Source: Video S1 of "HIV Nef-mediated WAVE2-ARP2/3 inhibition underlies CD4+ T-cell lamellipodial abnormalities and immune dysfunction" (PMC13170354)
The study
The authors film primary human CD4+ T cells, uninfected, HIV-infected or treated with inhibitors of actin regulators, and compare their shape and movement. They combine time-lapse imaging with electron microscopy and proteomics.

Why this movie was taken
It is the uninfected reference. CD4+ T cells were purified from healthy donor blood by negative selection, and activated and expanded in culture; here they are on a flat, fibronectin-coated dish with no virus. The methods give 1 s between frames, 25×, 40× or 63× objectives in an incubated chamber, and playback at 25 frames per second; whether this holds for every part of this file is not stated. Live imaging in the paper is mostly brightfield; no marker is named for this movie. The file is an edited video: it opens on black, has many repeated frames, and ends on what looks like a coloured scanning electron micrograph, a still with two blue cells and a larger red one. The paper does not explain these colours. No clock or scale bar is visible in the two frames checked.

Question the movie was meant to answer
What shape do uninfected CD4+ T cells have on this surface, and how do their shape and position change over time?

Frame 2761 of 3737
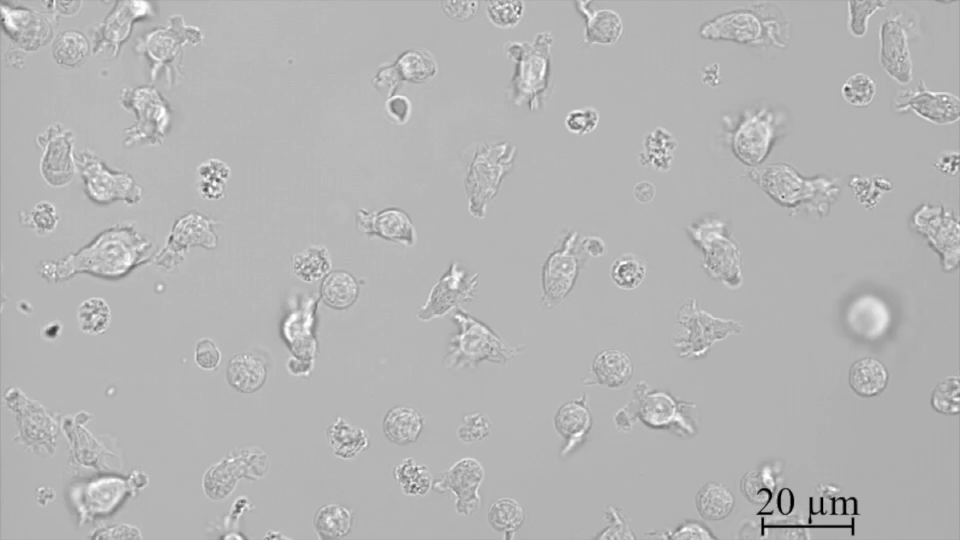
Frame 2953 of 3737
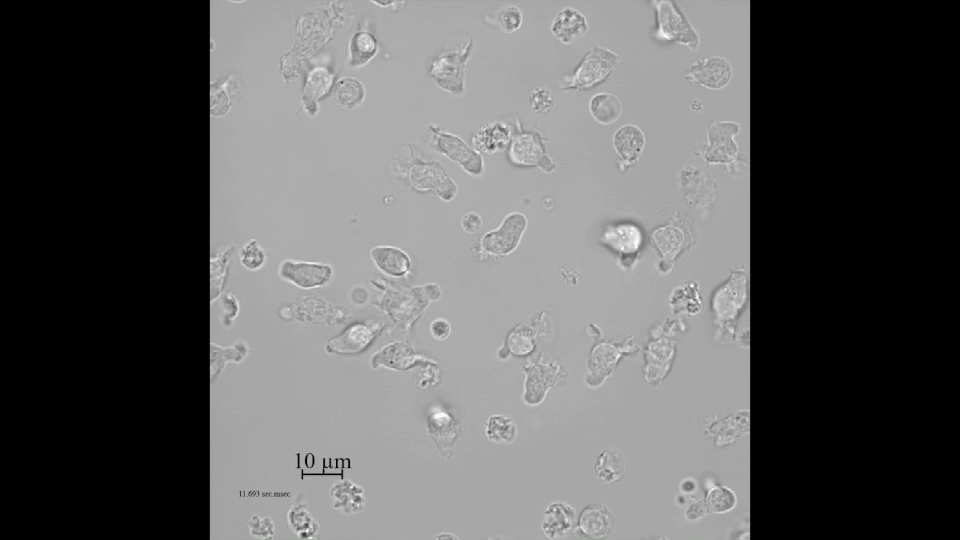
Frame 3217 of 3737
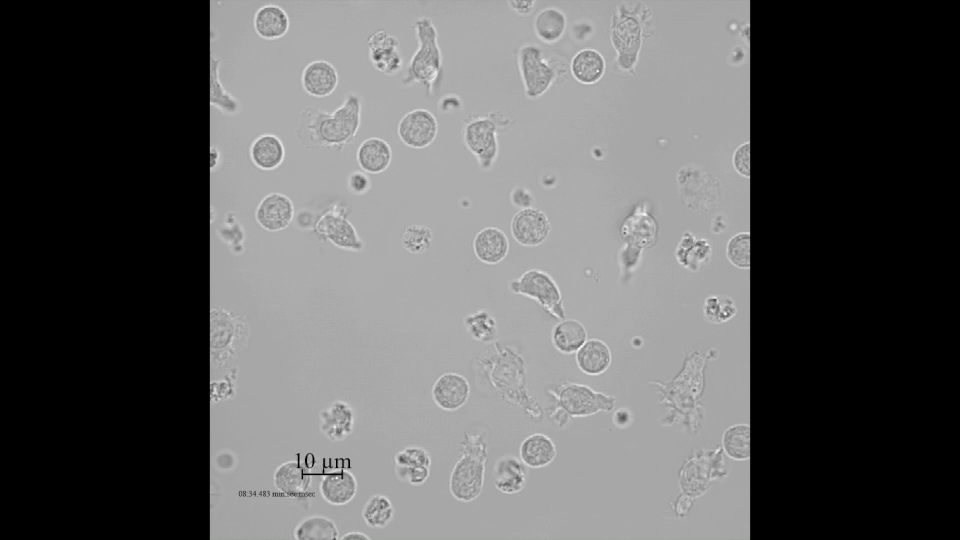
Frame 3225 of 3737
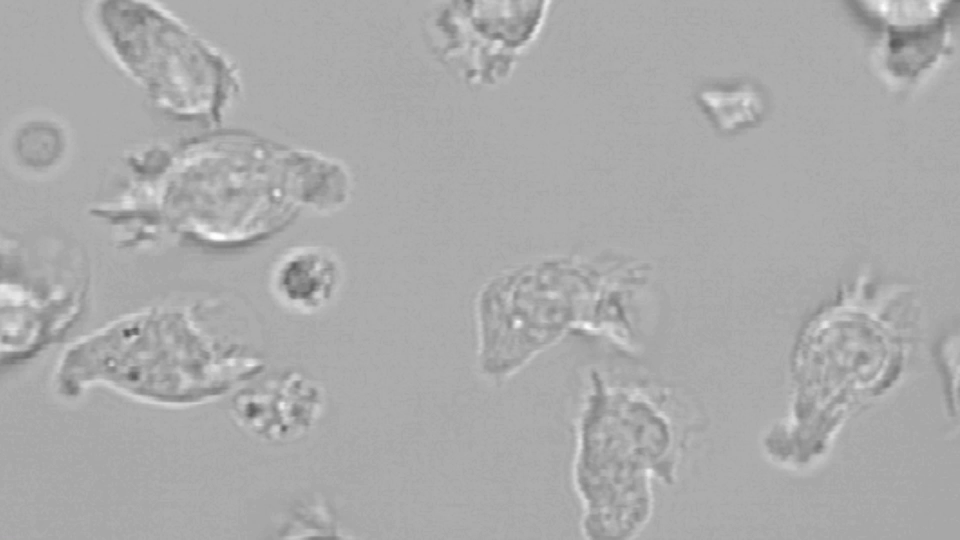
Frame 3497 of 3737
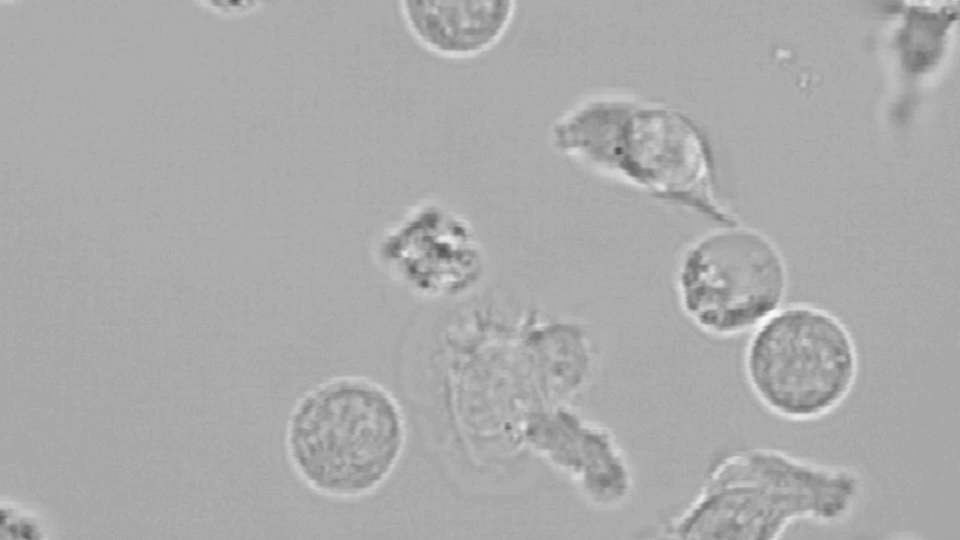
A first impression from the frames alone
Many cells lose polarity within minutes and round up in stages, with surface fringe outlasting the elongated shape. Seen: smooth spheres rise from about five to more than fifteen over about eight clocked minutes. Drift brings in many of them, but at least four cells round up in view, each within about a minute or less. In the replay, one cell becomes a fringed sphere and is still fringed minutes later, while its neighbour turns smooth sooner. Known: shape depends on the balance of actin protrusion, adhesion and cortical tension. Inference: the polarity axis collapses first and the folded membrane is resorbed later, so a fringed sphere may mark recent loss of polarity. Clustering in time suggests a shared trigger such as light, temperature, pH or loss of adhesion. This matters for an HIV comparison, because rounding can occur without virus.

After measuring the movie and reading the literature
Uninfected T cells round up within minutes
In one nearly nine-minute film of uninfected human T cells, 11 of the 13 spheres in the frame at the end had rounded up in view, but only about 5 of 12 passed through a fringed stage, and a second clip in the same video shows fewer spheres over time.

What cannot be tested comes first. There is no actin, membrane or viability marker and no log of focus, temperature or light, so neither the cause of rounding nor the fate of the fringe can be settled from this movie.

What is seen: in 8:46 of clock time, spheres in one uninfected field rise from about two to 13 inside the frame plus about three at its edges. Tracing the 13 back in strips, 11 rounded up in view, nine of them securely; one was round throughout, and one was fringed, became irregular, and rounded again. The first reader's "at least four" was an undercount, and inflow is minor.

The proposed order, shape first and fringe later, holds for about five of 12 cells, one weakly. Seven look smooth-bodied early, two of them keeping a tail for minutes. The fringed sphere is therefore neither a required stage nor a dependable sign of recent polarity loss. The replay pair is one example of the fringed form.

The smoothing itself is uncertain. Four fringed cells gain a sharp rim at 5.5-7.0 min although they became spheres at different times. The always-round cell gains halo too, and the single stationary patch loses about a fifth of its sharpness. My rim-roughness measure did not show the expected fall. Focus change may explain much of it.

The spheres drift at 2.8-5.4 um/min. Seven debris bodies drift at about 2.3-3.8, an eighth at 1.0, and the patch not at all. I infer that the spheres are loosely attached; whether detachment precedes rounding is unknown.

The net rise appears in one of four uninfected clips examined. In another, spheres fall from about 18 to 12 by eye, at least one clearly becoming a crawler and two more probably; outflow is not excluded. A third is about steady, and a fourth, untracked, shows no clear rise. Rounding is thus sometimes reversible in this video. Yet in the clip itself 11 cells rounded and none made a lasting return, which speaks against balanced switching, so I give ordinary switching about 50% and a shared trigger such as cooling about 40%.

The source paper already reports abundant rounded cells in mock cultures, and T cells are known to round on cooling. What remains is two forms of rounding in a dozen cells of one field. Separately, clock labels advance in 11.7-s units rather than 1 s, which matters to anyone measuring speed here.

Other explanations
1. Shared environmental trigger (cooling, light, pH), about 40%. For: nearly one-way in this clip; only 1 of 4 clips shows a net rise; T cells round below 32 C. Against: staggered onsets; about 15 polarised cells, edge cells included, remain at the end; incubated chamber stated. Test: logged temperature and light; cannot be run.

2. Damage or death, about 8%. For: much granular debris; no viability dye. Against: no blebbing or swelling in the 13 tracked cells; interior texture about steady in most (M is contaminated by the scale bar).

3. Inflow as main cause: rejected, 11 of 13 rounded in view.

4. Focus change explains much of the fringe loss, about 45%, independent of 1-3. For: A gains halo, the patch loses sharpness, and 4 rims sharpen within 5.5-7.0 min. Against: smooth C and D coexist with fringed E and G, though heights may differ. Test: focal series; cannot be run.

5. Fringed sphere as a marker of recent polarity loss: not supported; 7 of 12 never clearly show it, H began in it, K kept it over 4 min.

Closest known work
Nearest on the event: PMC13147160 (opened by passages): D10 T cells go from lamellipodial crawling to rounded below 32 C. Same: crawler to sphere, imaged live. Differs: imposed cooling, cell line.
Nearest on this preparation: PMC13170354 (source, opened by passages): abundant rounded mock cells. Differs: no transitions analysed in what I read.
PMC2808253 (opened by passages): taxol gives spherical T cells, with ruffles often around the circumference after CXCL12, resembling a fringed sphere. Differs: drug and chemokine.
PMC7028084 (opened by passages): Arp3 knockdown rounds CTLs; says polarised cells migrate and rounded ones do not.
PMC2928276, PMC4649030: abstracts only.
Left as new: at most the split between fringed (5 of 12) and smooth-bodied (7 of 12) rounding in one field.

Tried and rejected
Mask-based counts and circle detection (a check no output, a check failed its control): discarded. Rim roughness: did not separate fringed from smooth cells, contaminated by neighbours and scale bar. Inflow as main cause, fixed fringe-to-smooth delay, and a rise common to all clips: rejected. Kept frames are not duplicates, but only every 7th frame is available. The small disc in a check moved unlike other debris; its template may have stuck, which was not checked. Halo is a proxy for rim sharpness, not a fringe measure.

